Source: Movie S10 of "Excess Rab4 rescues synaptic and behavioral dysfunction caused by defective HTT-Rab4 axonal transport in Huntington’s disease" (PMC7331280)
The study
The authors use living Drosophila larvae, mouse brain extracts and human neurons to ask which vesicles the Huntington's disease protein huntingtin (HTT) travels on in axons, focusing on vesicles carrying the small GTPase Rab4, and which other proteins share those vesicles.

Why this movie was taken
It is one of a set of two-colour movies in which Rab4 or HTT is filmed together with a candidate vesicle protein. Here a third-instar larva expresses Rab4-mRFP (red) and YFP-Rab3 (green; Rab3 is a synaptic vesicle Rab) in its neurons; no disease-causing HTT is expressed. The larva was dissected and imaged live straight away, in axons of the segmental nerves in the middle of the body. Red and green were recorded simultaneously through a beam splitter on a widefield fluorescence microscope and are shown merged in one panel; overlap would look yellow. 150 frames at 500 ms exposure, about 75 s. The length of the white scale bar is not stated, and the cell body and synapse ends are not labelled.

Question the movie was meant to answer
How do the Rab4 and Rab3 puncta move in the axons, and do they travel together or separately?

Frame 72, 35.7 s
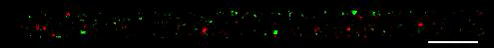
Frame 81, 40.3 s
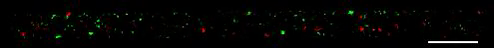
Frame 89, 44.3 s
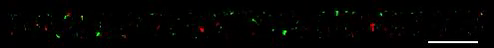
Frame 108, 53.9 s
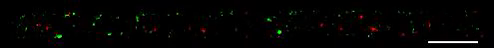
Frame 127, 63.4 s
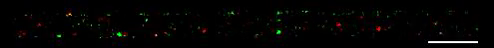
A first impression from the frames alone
A parked Rab4 membrane gains Rab3 signal repeatedly, mostly after a fast Rab3 carrier reaches it. Seen: this Rab4 punctum holds its place for the whole movie. Before about 35 s it shows mixed signal only occasionally (e.g. 8.6 and 18.6 s). A Rab3 carrier runs into it at about 34-35 s. Afterwards Rab3 recurs on or just beside it (e.g. 38.3, 44.3, 44.8, 53.9, 59.9, 61.9, 63.4, 68.5, 70.5 s), often offset to one side. Established: Rab4 marks early and recycling endosomal membrane; Rab3 marks synaptic vesicle precursors. Inference: a stationary axonal endosome may capture, dock or exchange material with passing Rab3 vesicles, so contact between the two Rabs could occur at parked sites and not on moving cargo. The same pattern could come from a Rab3 vesicle parked in an overlapping axon. A Rab3 punctum seen farther on at 36.2 s could be the original carrier passing through.

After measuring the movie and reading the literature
Rab3 lingers beside one parked Rab4 spot
At one stationary Rab4 spot in a fly nerve, Rab3 signal became about three times more frequent once a fast Rab3 carrier arrived and stayed slightly to one side of it, but a count of all places where Rab3 stops in the movie gives no sign that Rab4 spots are preferred.

Limits first: this is one parked Rab4 spot, one arrival and one movie. Whether both labels share an axon, touch or exchange material cannot be tested in a widefield nerve bundle. The test for preference could be run and gave no support: of 23 places where Rab3 stops, 3 lie near a parked red spot, with about 1.5 expected by chance.

The observation itself holds. The Rab4 punctum sits at x=68, y=14 throughout. A fast Rab3 track enters at the left, slows from 4.8 to 1.7 pixels per frame and reaches it at frame 70. Frames with Rab3 signal then rise from 15% to 49% (interval of the rise 20-49 points), with the step at frames 64-70. Two other stable parked Rab4 spots show no rise, and left-shifted windows fall. About 1.3% of positions in the same rows change as much, though cruder scans gave 3-6%. In a wider window, frames 91-120 are no higher than the first 35 frames, so the rise is clearest close to the spot. Mixed frames before arrival are real.

The interpretation needs narrowing. The gain is centred about 3 pixels to the lower left of Rab4, mainly in rows 16-18. The incoming signal looks like two vesicles: a leader in the upper rows and a follower in the lower rows, where the residue stays. A spot in the leader's row reappears beyond and can be followed, with gaps, to x~155, but green already lay just past the site, so that link is uncertain. 'Repeatedly gains' overstates it: one arrival, then flicker like that of other parked Rab3 spots. At a second parked Rab4, x=360, an incoming Rab3 went past and lingered on a parked Rab3.

Best reading, about 60%: a Rab3 vesicle stalled beside this Rab4 organelle, for an untested reason. A shared or local pause site is at least as likely a cause as Rab4 itself.

The source paper reports only that under 1% of Rab3 trajectories associate with Rab4; Fig 2 and the supplement text show no such encounter. Stopping at occupied sites is known: synaptic and active-zone vesicles pause together, stationary cargo stalls moving cargo, and RAB-3 vesicles pause or pass at fixed positions. Only the pairing is new, with n=1. Counting Rab3 stops at parked Rab4 in many singly labelled axons would settle it.

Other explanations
1. Stop caused by a local feature (microtubule end, shared pause site, crowding), Rab4 incidental: about 50%; compatible with the best explanation. For: most Rab3 stops (20 of 23) are not at parked Rab4; one mover pauses at (205,13) over about f30-48 although the nearest parked Rab4 is about 18 px away. Against: nothing decisive.
2. Rab3 stopped in a neighbouring, overlapping axon: about 25%. For: widefield bundle, steady side offset. Against: incoming Rab3 overlapped the red spot at f70 and slowed there.
3. Repeated capture or exchange by the endosome (reader's proposal): about 4%. For: Rab3 recurs. Against: side offset, one arrival, no enrichment, and at the other row-near parked Rab4 (360,17) an incoming Rab3 went past (x 374 at f50 to 355 at f58) and lingered 7 px beyond, on an already parked Rab3, leaving no lasting gain.
4. Compression, bleed-through or drift: about 5%. Against: step timed to the carrier, absent at equally bright (203,30), drift under 1 px.
5. Carrier passed; later unrelated Rab3 traffic gave the rise: about 15%. For: possible continuation to x~155; wide-window occupancy in f91-120 is back to the starting level. Against: early, compact, off-centre patch.

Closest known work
Nearest opened: PMC3103415 (matching passages). Synaptic-vesicle and Piccolo-Bassoon vesicles share pause sites and pause more if the other is present (76% against 45%), yet depleting one barely changed the other's pausing. Same: moving synaptic-vesicle carriers stop where another organelle is parked. Differs: cultured neurons, other cargo, many events. Left as new: only the Rab3/parked-Rab4 pairing in a fly nerve, n=1.
PMC6823667 (review, matching passages): stationary cargo impedes moving cargo of any type (citing Sood 2018, Che 2016). Same kind; Rab3 with Rab4 not named in the passages read.
PMC7873188 (matching passages): GFP::RAB-3 vesicles pause at or traverse the same axonal positions, taken as microtubule ends. Same pass-or-pause; no second organelle.
PMC4695265 (Che 2016): tried, not in the open collection. PMC13070254 and PMC10959120: search openings only.

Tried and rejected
General brightening: red falls slightly and left-shifted windows fall. Drift: under 1 px. Whole-carrier arrest: not favoured, later site signal is mostly well below the carrier's. Faint Rab4 at x~158 with a Rab3 pause f90-102: red too faint, peak 1.2. Second case at (360,17): Rab3 went past and lingered on a parked Rab3 at x~352, no lasting Rab4-site gain. At (203,30): one Rab3 mover passed about 8 px away without stopping (x 200 at f42 to 215 at f48); not row-matched, so weak as a counter-example. Preference of Rab3 stops for parked Rab4: 3 of 23 against 1.5 expected, not supported. Step scan in other movies: uninformative in S2 and S5.

